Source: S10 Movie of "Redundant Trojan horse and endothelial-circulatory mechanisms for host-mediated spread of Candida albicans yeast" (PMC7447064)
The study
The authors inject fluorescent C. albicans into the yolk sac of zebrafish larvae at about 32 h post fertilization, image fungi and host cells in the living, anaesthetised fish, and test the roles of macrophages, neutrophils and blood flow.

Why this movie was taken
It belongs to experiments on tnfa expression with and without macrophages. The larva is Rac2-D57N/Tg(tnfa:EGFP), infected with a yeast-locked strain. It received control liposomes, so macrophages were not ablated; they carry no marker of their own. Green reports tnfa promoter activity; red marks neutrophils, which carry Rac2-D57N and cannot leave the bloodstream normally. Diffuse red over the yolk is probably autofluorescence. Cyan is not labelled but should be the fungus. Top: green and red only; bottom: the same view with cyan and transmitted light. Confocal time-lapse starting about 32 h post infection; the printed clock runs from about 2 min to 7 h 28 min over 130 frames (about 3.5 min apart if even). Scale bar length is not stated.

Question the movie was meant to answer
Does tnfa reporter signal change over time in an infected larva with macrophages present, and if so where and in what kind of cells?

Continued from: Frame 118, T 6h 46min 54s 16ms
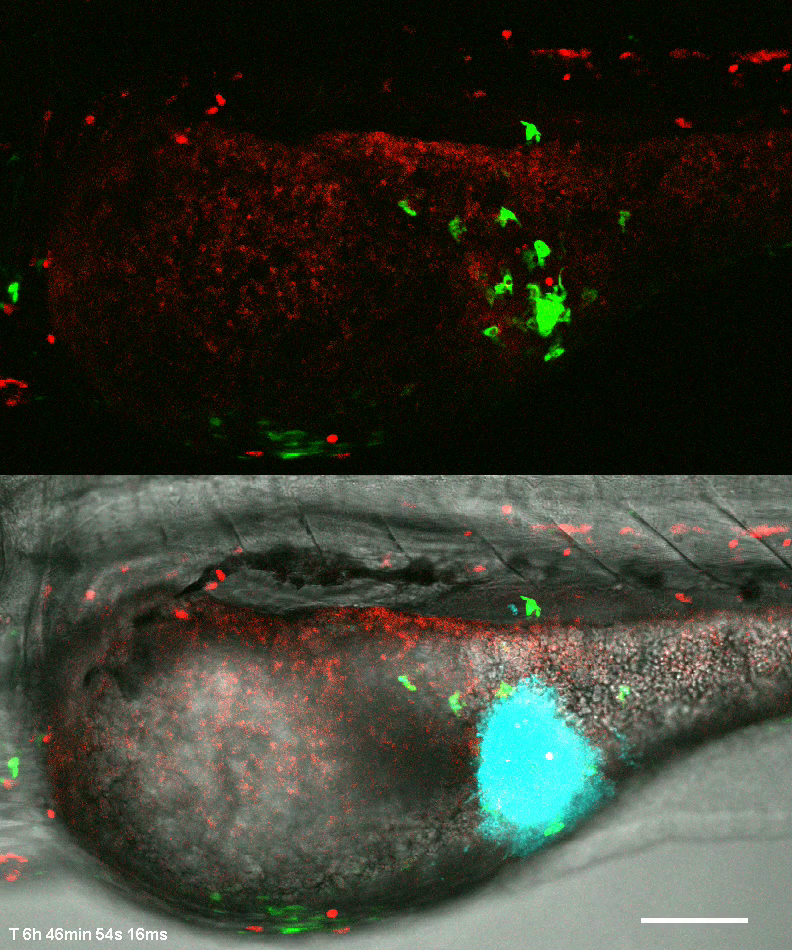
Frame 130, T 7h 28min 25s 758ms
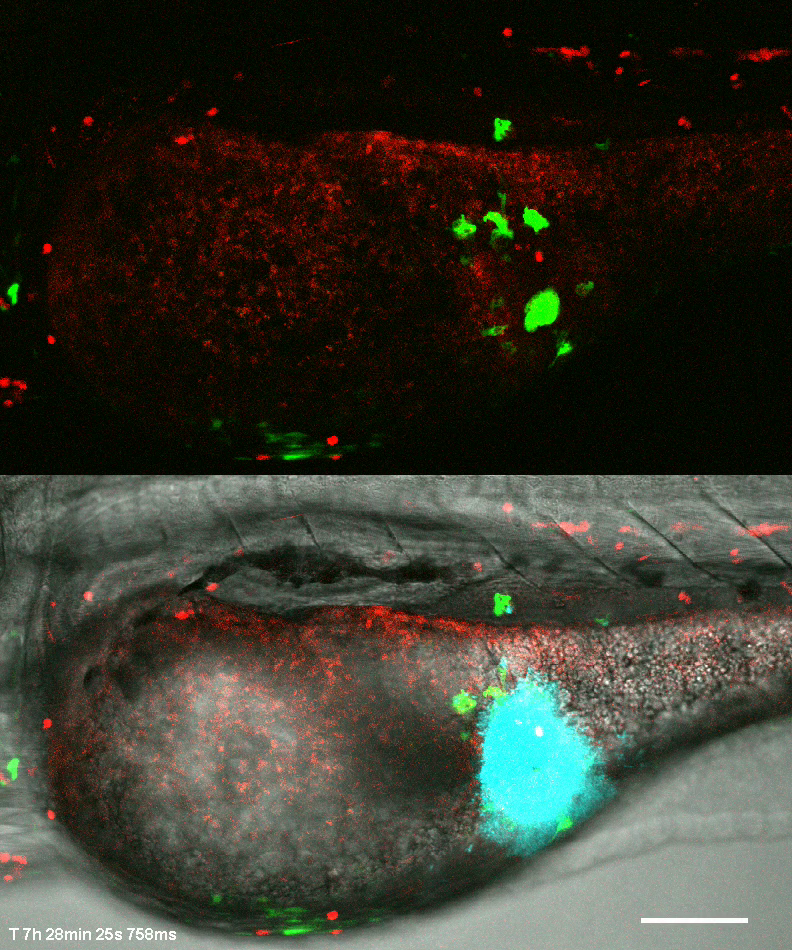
The tnfa-expressing cells, probably macrophages, are regathering at the dorsal-anterior edge of the yeast. The two that had moved out across the yolk turn back by 6 h 53 min, and an anterior-edge cell climbs up to join them by 7 h 14 min. By the end the group separates, with one member sending a process over a yeast speck at the dorsal tip. The yolk-extension cell retraces its path to the dorsal margin, so traffic remains two-way.

The cell above the yolk moves onto the nearby yeast speck by about 7 h and stays with it, suggesting capture, though overlap in depth is possible. The core retracts its processes and becomes a smooth, compact body, or absorbs adjoining cells.

One neutrophil keeps its dorsal position until about 7 h 4 min, some 40 minutes in all; after it goes, others appear only briefly. Over the movie, the area of reporter signal around the infection rises about fourfold, with more separate positive cells and, on average, brighter ones. Movement and reporter accumulation both contribute. The immobile ventral patch brightens only modestly, late on. The yeast mass ends larger than it began, mainly dorsally. The cells' macrophage identity remains inferred.

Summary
Yeast-locked Candida forms one focus in the yolk, and host cells, probably macrophages, surround it while transcribing tnfa. Rac2-D57N neutrophils mostly stay in the blood. At 2 min one irregular tnfa-positive cluster lies over the yeast. From about 37 to 43 min separate positive cells appear around the mass, and one crosses the yolk by 1 h 35 min with a yeast speck travelling on it. From 3 to 6 h more individual cells become visible, approach, leave and return, several of them with yeast signal inside, while a bright core stays on the fungus. After 6 h some disperse; one moves above the yolk and sits on a yeast speck from about 7 h, while others regather at the dorsal-anterior edge. Neutrophils are held repeatedly over one dorsal site from 2 h 3 min, for up to about an hour each time. The yeast mass grows by roughly 30–50% in outline, mostly in the first three hours and mainly dorsally, and its edge frays, so these cells do not stop its expansion, although a shift in depth or orientation could contribute.

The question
Largely answered. Reporter signal around the fungus increases: its area rises about fourfold between 22 min and the end, from one cluster to about ten separate bodies. Cells outside the core are on average nearly twice as bright late as in the first 90 minutes, which suggests EGFP accumulation as well as arrival. Depth, moving cells and EGFP persistence still prevent a clear reading of new transcription, and one apparent brightening, at the posterior edge near 4 h, was a second cell overlapping a dim one. Gains are greatest at the infection. Away from it, the immobile ventral patch brightens modestly after about 5 h and a stationary spot ahead of the yolk brightens steadily. The mobile cells lack neutrophil marker, are branched and appear to hold yeast, so they are probably macrophages. The clodronate larva of the same experiment (S11 Movie) supports this: over seven hours no motile tnfa-positive cells appear, while stationary spots ahead of the yolk and along its ventral side remain, so those here are probably background expression rather than macrophages. That is one larva, with a larger and differently placed infection.

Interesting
First, the tnfa-positive core holds its place for over seven hours, branches, then becomes smooth and compact. It could be a granuloma-like aggregate, a fused cell or one yeast-laden macrophage. Its persistence is certain, its nature is not. Macrophage membrane and nuclear markers at high resolution would distinguish these.

Second, neutrophils are repeatedly held at one dorsal site, sometimes in files, then clear. Local vessel narrowing, altered flow or endothelial adhesion could cause this. I am confident of the recurrence, but not of the cause. Labelled endothelium and red cells, with uninfected Rac2-D57N and infected wild-type larvae, would test it.

Third, yeast travels both with and without visible reporter. One positive cell on the upper yolk carries yeast signal for about four hours, wandering and even turning back toward the fungus, while other specks move to the dorsal yolk margin with no reporter. Carriers may differ in activation state, or some yeast may be moved by flow. I am fairly confident that some positive cells hold yeast, and less so about the reporter-free carriers. A macrophage marker combined with tnfa:EGFP, photoconverted yeast and three-dimensional tracking would test this.

